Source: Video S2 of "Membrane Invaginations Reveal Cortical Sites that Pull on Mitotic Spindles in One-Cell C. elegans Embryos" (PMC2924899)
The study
The authors work on one-cell Caenorhabditis elegans embryos, where astral microtubules connect the mitotic spindle poles to the cell cortex. They partially weaken the acto-myosin cortex, by RNAi or drugs, and image the plasma membrane live to study how forces act between cortex and spindle.

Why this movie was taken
It is part of the basic description of embryos with a weakened cortex. The embryo comes from a worm given RNAi against nmy-2 (non-muscle myosin) for 23 h, a partial depletion. It expresses PH::GFP, the PH domain of phospholipase C delta 1, which binds plasma membrane phosphoinositides and so marks the plasma membrane (bright in this single greyscale panel). The paper's embryo imaging is spinning disc confocal, in one plane. The caption gives one frame every 3 s, played at 10 frames per second (30x real time). The printed clock, apparently min and s, runs from 00 01 to 06 05. There is no scale bar, and anterior and posterior are not labelled.

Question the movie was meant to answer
How does the plasma membrane look and behave over time in an embryo partially depleted of NMY-2, and where in the embryo?

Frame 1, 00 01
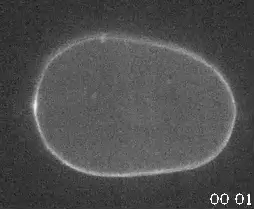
This is a one-cell *C. elegans* embryo, whose plasma membrane lies over a thin cortex of actin and the myosin NMY-2. Myosin pulling on actin normally keeps this layer tense and stiff; it drives the cortical flows that help polarise the zygote, and later the cleavage furrow. In mitosis, astral microtubules reach from the spindle poles to the cortex, where, from other work, dynein anchored through GPR-1/2 and LIN-5 pulls on them, more strongly at the posterior. A pull on the pole is equally a pull inward on its cortical anchor, and a stiff cortex resists it. Partial NMY-2 depletion asks what the membrane does when that resistance drops.

For now the surface holds together: PH::GFP traces one continuous, nearly smooth outline, with no furrow or internal membrane partition, so the embryo is undivided. The membrane is brighter at the middle of the blunter end, perhaps from locally folded or stacked membrane, and a small spot on one long side just projects inward; one frame cannot tell whether it is a fold or a lasting structure. The close-up shows no inward extensions at the narrower end. Spindle and chromosomes are unlabelled, so the mitotic stage and the embryo's polarity remain open.

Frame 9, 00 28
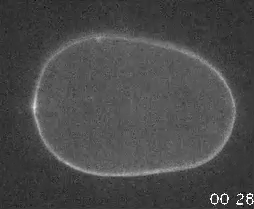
The surface remains intact and undivided, but part of it is probably moving slowly along the embryo. The small membrane projection on the long side persists and creeps steadily toward the blunter end, covering roughly a fortieth of the embryo's length in 27 s, while the outline and the bright patch at that end stay put. This makes it a lasting membrane structure rather than a momentary fold.

Its steady drift suggests that residual NMY-2 still drives weak cortical flow that carries attached membrane. If the embryo is about 50 µm long, as is typical, the speed is 2–3 µm/min, somewhat slower than the polarising flows reported in normal zygotes. Those flows run anteriorly, so the blunter end may be anterior, but one marker cannot settle this; sideways sliding of a single membrane fold could look the same.

No new inward extensions form, including at the narrower end, so any pulling by microtubules is not yet visibly deforming the membrane in this plane.

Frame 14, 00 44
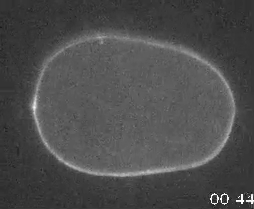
The cortex still holds the membrane in a nearly smooth, closed outline, but the small projection on the long side no longer behaves like something carried on a steady flow. It barely moves until about 00 38. By 00 41 the bright spot lies a little back toward the narrower end and reaches slightly deeper, by well under a micrometre if the embryo is about 50 µm long. Such a jump fits a short membrane fold or tubule being tugged or bending, or a new one forming beside the old; a microtubule pull is possible, but microtubules are unlabelled. This weakens my earlier reading of cortical flow, and with it the hint that the blunter end is anterior.

At the narrower end, a faint, short inward streak appears at 00 35 and is gone by 00 38. It could be a brief membrane invagination, but a single faint sighting is not enough to count it. The bright patch at the blunter end stays put.

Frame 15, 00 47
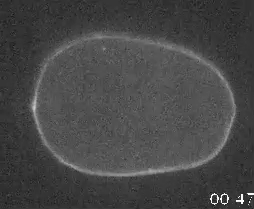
The membrane structure on the long side is now probably being pulled into the cytoplasm. Its bright PH::GFP tip, just beneath the surface at 00 44, lies about 3 µm deep at 00 47 if the embryo is 50 µm long. That is nearly 2 µm in 3 s, roughly 0.5 µm/s, far faster than the earlier drift and mainly inward. It favours the tugging I suggested at 00 44 over a fold sliding along the surface.

This speed is within the range for dynein-driven transport, so a pull along an astral microtubule is plausible but unproven. No stalk now joins the spot to the membrane: it may be the tip of a tubule too thin or out of plane to see, or a vesicle that has pinched off. A different vesicle entering the plane is also possible.

The surface itself does not dent, so any force is very local. On the opposite long side, a small bright thickening projects slightly inward; the narrower end shows no clear invagination.

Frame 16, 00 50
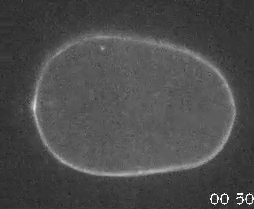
The fast inward movement of the membrane structure on the long side has stopped. Its PH::GFP spot stays about 3 µm deep, on the 50 µm assumption, shifting only about 0.5 µm, mostly parallel to the surface toward the blunter end. It also looks somewhat brighter, so it is a real membrane-bearing object, perhaps now better in focus.

A membrane tubule still joined to the surface would be expected to retract under membrane tension once its pull ended. The lack of recoil therefore suggests that the tip is still held, perhaps by a motor on a microtubule, or that a vesicle has already separated. No stalk is visible to decide between them.

On the opposite side, the small inward thickening has flattened; a faint brighter patch lies about 2 µm nearer the blunter end, but one interval cannot show whether it is the same structure. The rest of the surface, including the narrower end, stays smooth, so the weakened cortex still holds the embryo's overall shape.

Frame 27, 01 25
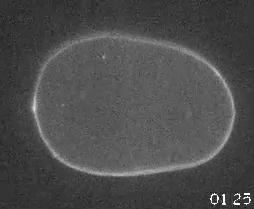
The membrane structure on the long side goes through further pauses and pulls. Taking the embryo as 50 µm long, its PH::GFP spot slips back from about 3 to 2 µm deep by 01 00, steps in again to 3 µm at 01 06, and hovers at 2.5–3 µm until 01 22. It then lies more than 5 µm deep at 01 25, a step of nearly 3 µm in 3 s, or about 0.9 µm/s, still within the dynein range. The partial return corrects my 00 50 reading of no recoil, but still fits either a tethered tubule or a vesicle shuttling on microtubules. The spot is faint at 01 19 and 01 22, so a different one could have entered the plane.

Other internal membrane is present. A faint spot about 14 µm inside the blunter end recurs at one place until 01 03, and another appears 6–7 µm inside that end at 01 22 and 01 25. Small membrane thickenings also come and go: one on the opposite side fades after 01 06, and one beside the blunter end shows between 01 09 and 01 19. Near the narrower end, the surface flattens slightly around 01 06 and rounds again without invaginating, so the cortex still keeps the embryo's overall shape.

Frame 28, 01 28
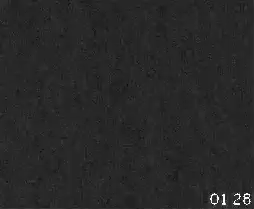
The embryo's state cannot be read at 01 28, because PH::GFP light is missing from the whole field, most likely from a lapse in illumination or recording. A biological cause is very unlikely. If the membrane lost the phosphoinositides that hold the PH domain, the probe would move into the cytoplasm and brighten it. Instead, the cytoplasmic haze, the membrane outline and even the faint background outside the embryo all vanish together within 3 s. Rupture would likewise be expected to leave fluorescent membrane and spilled cytoplasm.

This interval therefore says nothing about whether the inward pull near the long side continued, stopped or reversed after 01 25. It also breaks the tracking of both internal spots: at the roughly 0.9 µm/s of the last step, a spot could move more than 5 µm before the next usable image, so matching it afterwards will be less certain. The earlier readings stand unchanged.

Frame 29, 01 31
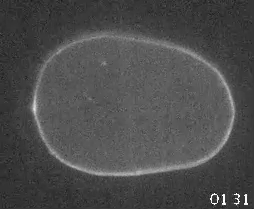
The embryo is intact, and membrane is probably still being carried inward. PH::GFP returns to the whole outline and the cytoplasm at once, confirming that 01 28 was a recording lapse.

The spot near the long side now lies about 7 µm deep, assuming a 50 µm embryo, against a little over 5 µm at 01 25. If it is the same object, it averaged roughly 0.3 µm/s across the gap, so the pull seen at 01 25 probably continued, though more slowly on average. A faint, short streak lies about 14 µm inside the blunter end. A spot was visible repeatedly at nearly this place until 01 03, so the streak is more likely that membrane coming back into view than the 01 25 spot travelling 7 µm in 6 s.

Inward movement near the long side would fit motor transport toward a centrosome, but no stalk or microtubule is visible. The narrower end stays smooth, so the surface still resists large-scale deformation.

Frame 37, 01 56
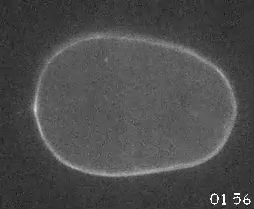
The surface at the narrower end is now yielding briefly, over a broad area. One flank beside the tip flattens at 01 34, leaving the tip angular, relaxes slightly at 01 41, flattens again by 01 44 and becomes slightly concave near the tip at 01 47, then rounds out by 01 53. The inward shift is at most about 0.6 µm, assuming a 50 µm embryo, and the flank does not fully regain its starting position. This repeats the milder flattening near 01 06 and tempers my 01 31 statement that the surface resists large-scale deformation. Partial recovery within seconds fits a cortex soft enough to be drawn inward yet still able to recover. Microtubule pulling from a nearby spindle pole could do this, as could patchy contraction by residual NMY-2. No thin inward extension is seen there.

The inward run of the spot near the long side has ended: it hovers about 6–6.5 µm deep, as if held or merely drifting. Faint spots deeper than 10 µm from the blunter end come and go within a few micrometres of the streak seen at 01 31, so membrane seems to linger in that region rather than travel across it.

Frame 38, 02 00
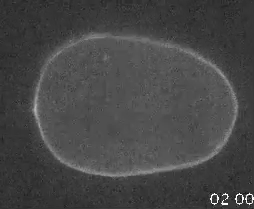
Little changes over this interval, and the weakened cortex still holds the embryo's overall shape. The narrower end stays rounded, without an inward extension, so its earlier yielding has not resumed.

The PH::GFP spot near the long side moves back toward the surface by about 0.6 µm, to a little over 5 µm deep if the embryo is 50 µm long, and looks slightly elongated along its inward axis. This fits a membrane structure still hovering under weak or balanced forces, perhaps a tether relaxing a little or a vesicle jiggling on a microtubule. The shift is too small to count as a retraction, and no stalk is visible.

The shoulder between the blunter end and that long side is slightly flatter, with a subtle corner where it meets the long side. If this persists, soft cortex is yielding there too, perhaps to microtubule pulling or uneven contraction by residual NMY-2; one frame cannot tell it from normal fluctuation.

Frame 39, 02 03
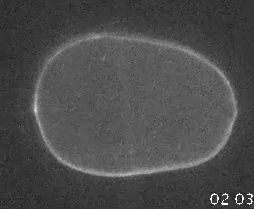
The surface at the narrower end may be starting to yield again. The flank between the tip and the opposite long side loses a little of its curve, moving in by only about 0.2 µm next to the tip if the embryo is 50 µm long, and the tip looks more angular. The shift is close to the measurement limit, but it resembles the start of the flattening at 01 34, so that episode may not have been isolated. Repeated pulling by microtubules on a soft cortex could cause this, as could uneven contraction by residual NMY-2.

The shoulder near the blunter end hardly changes shape; a brighter membrane patch remains at its corner, perhaps a small fold. The PH::GFP spot near the long side stays a little over 5 µm deep but now appears as a thin, tilted streak, as a short tubule or a stretched vesicle might.

A second faint streak, roughly perpendicular to the surface, appears about 5 µm inside the opposite long side, in the narrower half. It could be membrane drawn inward there, but it has no visible link to the surface and is seen only once.

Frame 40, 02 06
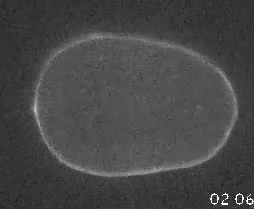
The soft cortex at the narrower end is still yielding gently. The flank between the tip and the opposite long side stays flattened and becomes slightly straighter, by about 0.3 µm at most if the embryo is 50 µm long. This supports the onset I suggested at 02 03, although the change is near the measurement limit and the flank has not become concave. Microtubule pulling and uneven residual NMY-2 contraction both remain possible.

Inside, the PH::GFP streak near that long side is gone, and a faint spot now lies about 9 µm in from the narrower tip. Reaching it from the streak's position would take roughly 3.5 µm/s, faster than dynein usually moves, so this is probably a separate membrane structure entering the plane. It has no visible stalk, so its origin at the surface is unproven.

The older spot near the first long side dims at a similar depth, so it may be leaving the plane; the pause in its inward movement continues.

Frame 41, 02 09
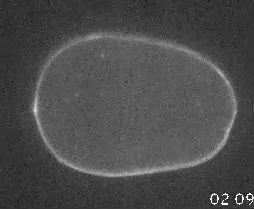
The soft cortex on the flank beside the narrower tip stays flattened and the tip angular, with at most another 0.3 µm of inward movement, assuming a 50 µm embryo. It has now held for about 6 s without recoiling, so the inward load, from microtubules or residual NMY-2, probably persists, but the flank is not concave and sends no thin extension inward.

The PH::GFP spot near the first long side brightens again and moves nearly 1 µm back toward the surface, to about 5 µm deep, so my 02 06 suggestion that it was leaving the plane was premature. Slow retreat at roughly 0.3 µm/s fits a weakly held tether or a vesicle shuttling on microtubules; no stalk separates these.

The spot about 9 µm inside the narrower tip dims but hardly moves, so it is probably a real membrane structure that is not being transported. Another faint spot, about 10 µm inside the blunter end, has no visible origin.

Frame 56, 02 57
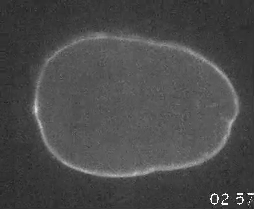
The soft cortex beside the narrower tip now gives way at small points instead of only flattening broadly. The flank stays nearly straight through 02 34 and shows a small step near the tip at 02 41. A short bright projection then marks a second site about 4 µm farther along at 02 44 and 02 47, assuming a 50 µm embryo. By 02 57 the site nearer the tip carries a sharp notch with a faint extension. Narrow indentations at separate places fit pulling at discrete cortical anchors: in other one-cell embryos, PH::GFP invaginations depend on microtubules and cortical force generators (PMC6214656). A local contractile fold is not excluded.

A faint streak, about 2.5 µm long, lies about 5 µm inside the tip. It points inward like a drawn-out membrane tubule but has no visible link to the surface. Deeper on nearly the same line, the spot about 9 µm inside the tip keeps reappearing in one place, so something holds it, perhaps a nearby spindle pole. If pulling is stronger here, this end may be posterior, but polarity is still unmarked.

The spot near the first long side deepens slightly by 02 15, holds until 02 25, fades and is no longer seen by 02 34. Shallow kinks elsewhere, including on the opposite long side, suggest wider yielding.

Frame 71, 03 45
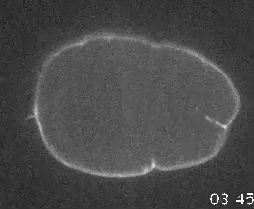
The embryo is now drawing membrane tubules in at the narrower end. A thin stalk leaves the notch beside the tip at 03 00, fades by 03 07 as the notch sharpens, and regrows from 03 10 to about 7–8 µm by 03 20, assuming a 50 µm embryo, or roughly 0.4 µm/s. Its faint outer end is then lost, but 6 µm or so remains through 03 45. The streak inside the tip persists as a second tubule: at 03 07 and 03 10 it shows a faint link to the surface, and it is gone by 03 16. The two converge near the spot held 9–10 µm inside the tip, which is seen again from 03 42. A shared target fits dynein pulling along astral microtubules from one spindle pole, although neither is labelled.

The kinks I called wider yielding at 02 57 are probably the start of cleavage. A fold on the opposite long side sharpens by 03 45, facing a shallow dent on the first. Membrane folds on the blunter side of both sites slide toward them at about 3–4 µm/min, so cortex is probably flowing into the forming furrow. In normal embryos converging flows reach about 6 µm/min (PMC6803361), so residual NMY-2 may suffice for a slower flow. The off-centre position suggests the narrower end is posterior.

At the blunter end, a thin outward thread appears by 03 10, perhaps membrane attached to the egg layers or a polar body.

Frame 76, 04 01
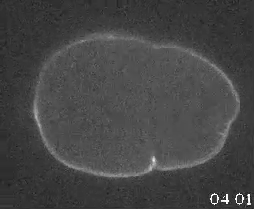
The pull on the tubule beside the narrower tip has ended, while the cleavage fold keeps advancing. The tubule dims and shortens slightly, by less than 1 µm if the embryo is 50 µm long, until 03 52. At 03 55 its V-shaped base has opened into a shallow concavity, yet a faint fragment still lies about 4 µm inside, where the outer stalk was; it is gone by 03 58. Opening of the V suggests that the load on that site was released. The fragment left behind suggests that the stalk broke or thinned out of sight rather than being drawn back whole, perhaps after a motor or microtubule let go of the base. The spot 9–10 µm inside the tip stays put throughout, so it is not simply the retracting end. A bright point farther along the flank at 03 58 becomes one or two faint projections, up to about 1.5 µm long, at 04 01, so pulling may be restarting at other sites.

The fold on the opposite long side lengthens by roughly 1 µm and brightens as the second fold sliding in from the blunter side merges with it by about 03 58, which would add membrane to the furrow. The dent facing it stays shallow, so ingression is one-sided in this plane, and residual NMY-2 may be driving it. The outward thread at the blunter end disappears by 03 52.

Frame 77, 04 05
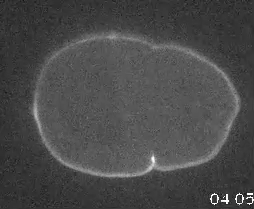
The brief pulls beside the narrower tip have let go, and the soft cortex there is springing back. The short projections seen at 04 01 are gone, and the shallow concavity has moved out by a fraction of a micrometre, assuming a 50 µm embryo, leaving a nearly straight flank. Projections this short-lived would fit dynein-microtubule contacts that engage and release within seconds, but they were seen for only a few seconds and may simply have left the plane. The flank does not regain its full curve, so some inward load probably remains, from microtubules or uneven residual NMY-2.

The adjoining surface toward the cleavage fold flattens slightly, leaving a blunt corner between the two stretches. The fold may be drawing that surface taut, or load may have shifted along the cortex. Its bright inner end is at most about 0.5 µm deeper, while the opposing dent sharpens only slightly, so cleavage remains one-sided in this plane.

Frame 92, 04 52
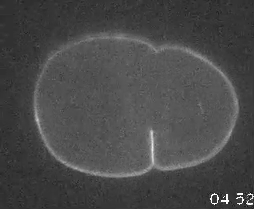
Cleavage is now the dominant event: the one-sided fold is advancing as a furrow, and the cortex beside the narrower tip has relaxed. Assuming a 50 µm embryo, the fold deepens from about 3 to 9 µm in 47 s, or roughly 0.13 µm/s. Normal rings in this embryo constrict at about 0.2 µm/s (PMC6063732), so "slow" in my earlier notes no longer fits. Its steady advance suggests that residual NMY-2 can still drive ingression. Its bright, thin line fits two apposed membranes. The opposing dent deepens by only about 1 µm, becoming a clear V by 04 52, while membrane marks on the blunter side slide toward it at about 3 µm/min, so cortex still moves into the lagging side. The furrow would separate a larger blunter part from a smaller narrower one, supporting the narrower end as posterior.

That end's flank regains most of its curve by about 04 21–04 30, so the inward load there has probably fallen. A bright membrane patch on it lasts from 04 14 to about 04 21. The spot about 9 µm inside the tip is seen at 04 14 and 04 21, then from 04 40, and lengthens into a streak nearly 3 µm long by 04 52. It lies where the earlier tubules pointed, so it may be membrane they left near a spindle pole; no link to the surface is visible.

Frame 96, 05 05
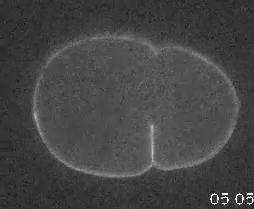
The furrow keeps cutting inward, mostly from one side. If the embryo is 50 µm long, the fold's inner end advances by about 1.5 µm in 13 s, or roughly 0.12 µm/s, close to the average since 04 05. The membrane at its mouth also moves slightly inward, while the opposing V deepens by a micrometre at most. Residual NMY-2 probably still powers a contractile ring at the leading edge, with membrane following into two closely apposed layers. The lopsidedness need not come from myosin depletion: in normal zygotes one edge of the ring ingresses before the other, and this depends on anillin (PMC12013513).

Inside the narrower end, the streak seen at 04 52 breaks up into faint specks, still visible at 05 02 and weaker at 05 05, that stay within about a micrometre of the same place. A membrane remnant held near one point, perhaps around a spindle pole, fits this better than a tubule under sustained pull. The nearby cortex stays rounded without a notch, so strong microtubule pulling is not evident there now.

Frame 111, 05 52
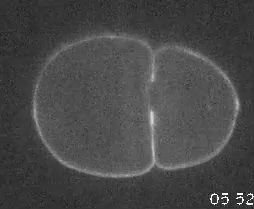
The two sides of the furrow are now closing on each other, with the lagging side catching up. Assuming a 50 µm embryo, the former shallow V deepens steadily by 6–7 µm in 47 s, about 0.14 µm/s, while the deeper fold gains only about 3 µm, mostly before 05 36. The in-plane gap falls from about 17 to 7 µm, so "mostly from one side" no longer describes ingression. As this side speeds up, two membrane marks on the adjoining surface of the larger cell slide toward it at 5–6 µm/min, up from about 3 µm/min before, so cortex is probably being drawn into the ring there. In other embryos, ring-directed flow and ring myosin reinforce each other, and blocked flow delays the lagging edge (PMC10709429). Residual NMY-2 is probably still constricting the ring. At 05 52 a faint membrane line spans the gap, bowing slightly toward the larger cell. It may be the ring's edge or partition just out of plane, so completed separation is not shown.

At the narrower tip, PH::GFP concentrates at a small surface point by 05 20, peaks near 05 36 and dims at 05 45, leaving the tip slightly pointed. This may be a membrane fold or an outside attachment. A faint internal spot reappears about 7 µm away, but no tubule forms, so strong microtubule pulling remains unseen there.

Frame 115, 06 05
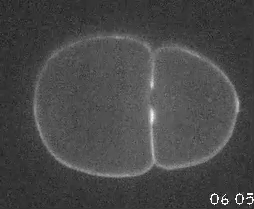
The contractile ring is still closing, and the embryo is not shown fully divided when the recording ends. Assuming a 50 µm embryo, the in-plane gap narrows from about 7 to about 5 µm in 13 s. The formerly lagging fold supplies nearly 2 µm of this, at about 0.14 µm/s, while the other adds roughly half a micrometre. Residual NMY-2 therefore probably still pulls the catching-up side at its earlier pace. PH::GFP is strongest at the two fold ends, consistent with membrane piling up or folding at the leading edge. The faint line across the gap persists, as expected of a ring edge or partition lying just above or below the plane.

The cortex of the smaller cell stays rounded. A small bright point sharpens again at its tip. The faint spot about 7 µm inside holds its place until 06 02; at 06 05 a spot lies about 2 µm to one side, either the same membrane shifting or another one. No tubule forms. In this movie the tubules with visible stalks formed at this presumed posterior end before the furrow deepened, and strong pulling has not visibly resumed there.

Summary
NMY-2 on actin keeps the cortex under the plasma membrane tense. In other work, cortical dynein pulls on astral microtubules, so each pull also draws its anchor inward. Here the weakened cortex held the embryo's shape, but small sites yielded. A PH::GFP membrane spot near one long side moved inward in bouts from 00 47, reaching about 7 µm deep (assuming a 50 µm embryo), and was lost by 02 34. The flank beside the narrower tip flattened by about half a micrometre from 01 06 and was notched at two sites by 02 47–02 57. It gave a stalked tubule at 03 00, which regrew from 03 10 to 7–8 µm. A second tubule, linked to the tip by a faint stalk at 03 07–03 10, was gone by 03 16. The first was lost by 03 58, after its base relaxed and left a fragment inside. From about 02 57 membrane marks slid toward the division plane, and a furrow cut first from one side and then from both. By 06 05 it had almost separated a larger cell from a smaller one, so enough NMY-2 probably remained to drive cleavage. The unequal division supports the narrower end as posterior. Microtubules and dynein were not labelled, so pulling is inferred.

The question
Partly answered. The membrane stays mostly smooth and continuous, but forms brief, narrow inward deformations. The stalked ones cluster at the narrower, presumed posterior tip between 02 57 and 03 55, just before and during furrow onset. Short projections follow at 03 58–04 01, and the flank is rounded again by about 04 21–04 30. In another embryo of the study with the same depletion (Video S1), the end marked by PAR-2 is also notched shortly before cleavage, which supports this polarity. Deformation is not exclusively posterior: a membrane spot moves inward near a long side in the blunter half (00 47–01 31), but no stalk joins it to the surface. In other embryos such invaginations depend on microtubules and cortical force generators, and also occur without NMY-2 depletion (PMC6214656). One embryo in one plane, without an untreated control or labelled microtubules, cannot establish frequency, the effect of depletion or the cause.

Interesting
1. A membrane spot keeps reappearing about 9–10 µm inside the narrower tip from 02 06 to about 05 05, and both tubules point toward it. It may be membrane gathered near the posterior spindle pole. Confident that the place is fixed, unsure what it is. Test: film PH::GFP with labelled centrosomes, and deplete GPR-1/2.

2. At 03 55 a fragment of the tubule remains about 4 µm inside although its base has already relaxed. The stalk may have broken, leaving membrane in the cytoplasm, or may have tilted out of plane. Moderate confidence. Test: fast volume imaging with labelled microtubules and dynein, and laser cutting of the stalk or microtubule.

3. The furrow's faster side switches: one fold leads until about 05 05, then the other catches up as membrane marks slide toward it at 5–6 µm/min, against about 3 µm/min before. In normal zygotes ring-directed flow feeds the ring (PMC6063732), so a delayed flow might explain the delayed side; uneven residual NMY-2 is an alternative. Fairly sure of the switch and of the sliding in this plane, unsure of cause. Test: end-on imaging of labelled NMY-2 across depletion levels, with and without anillin.

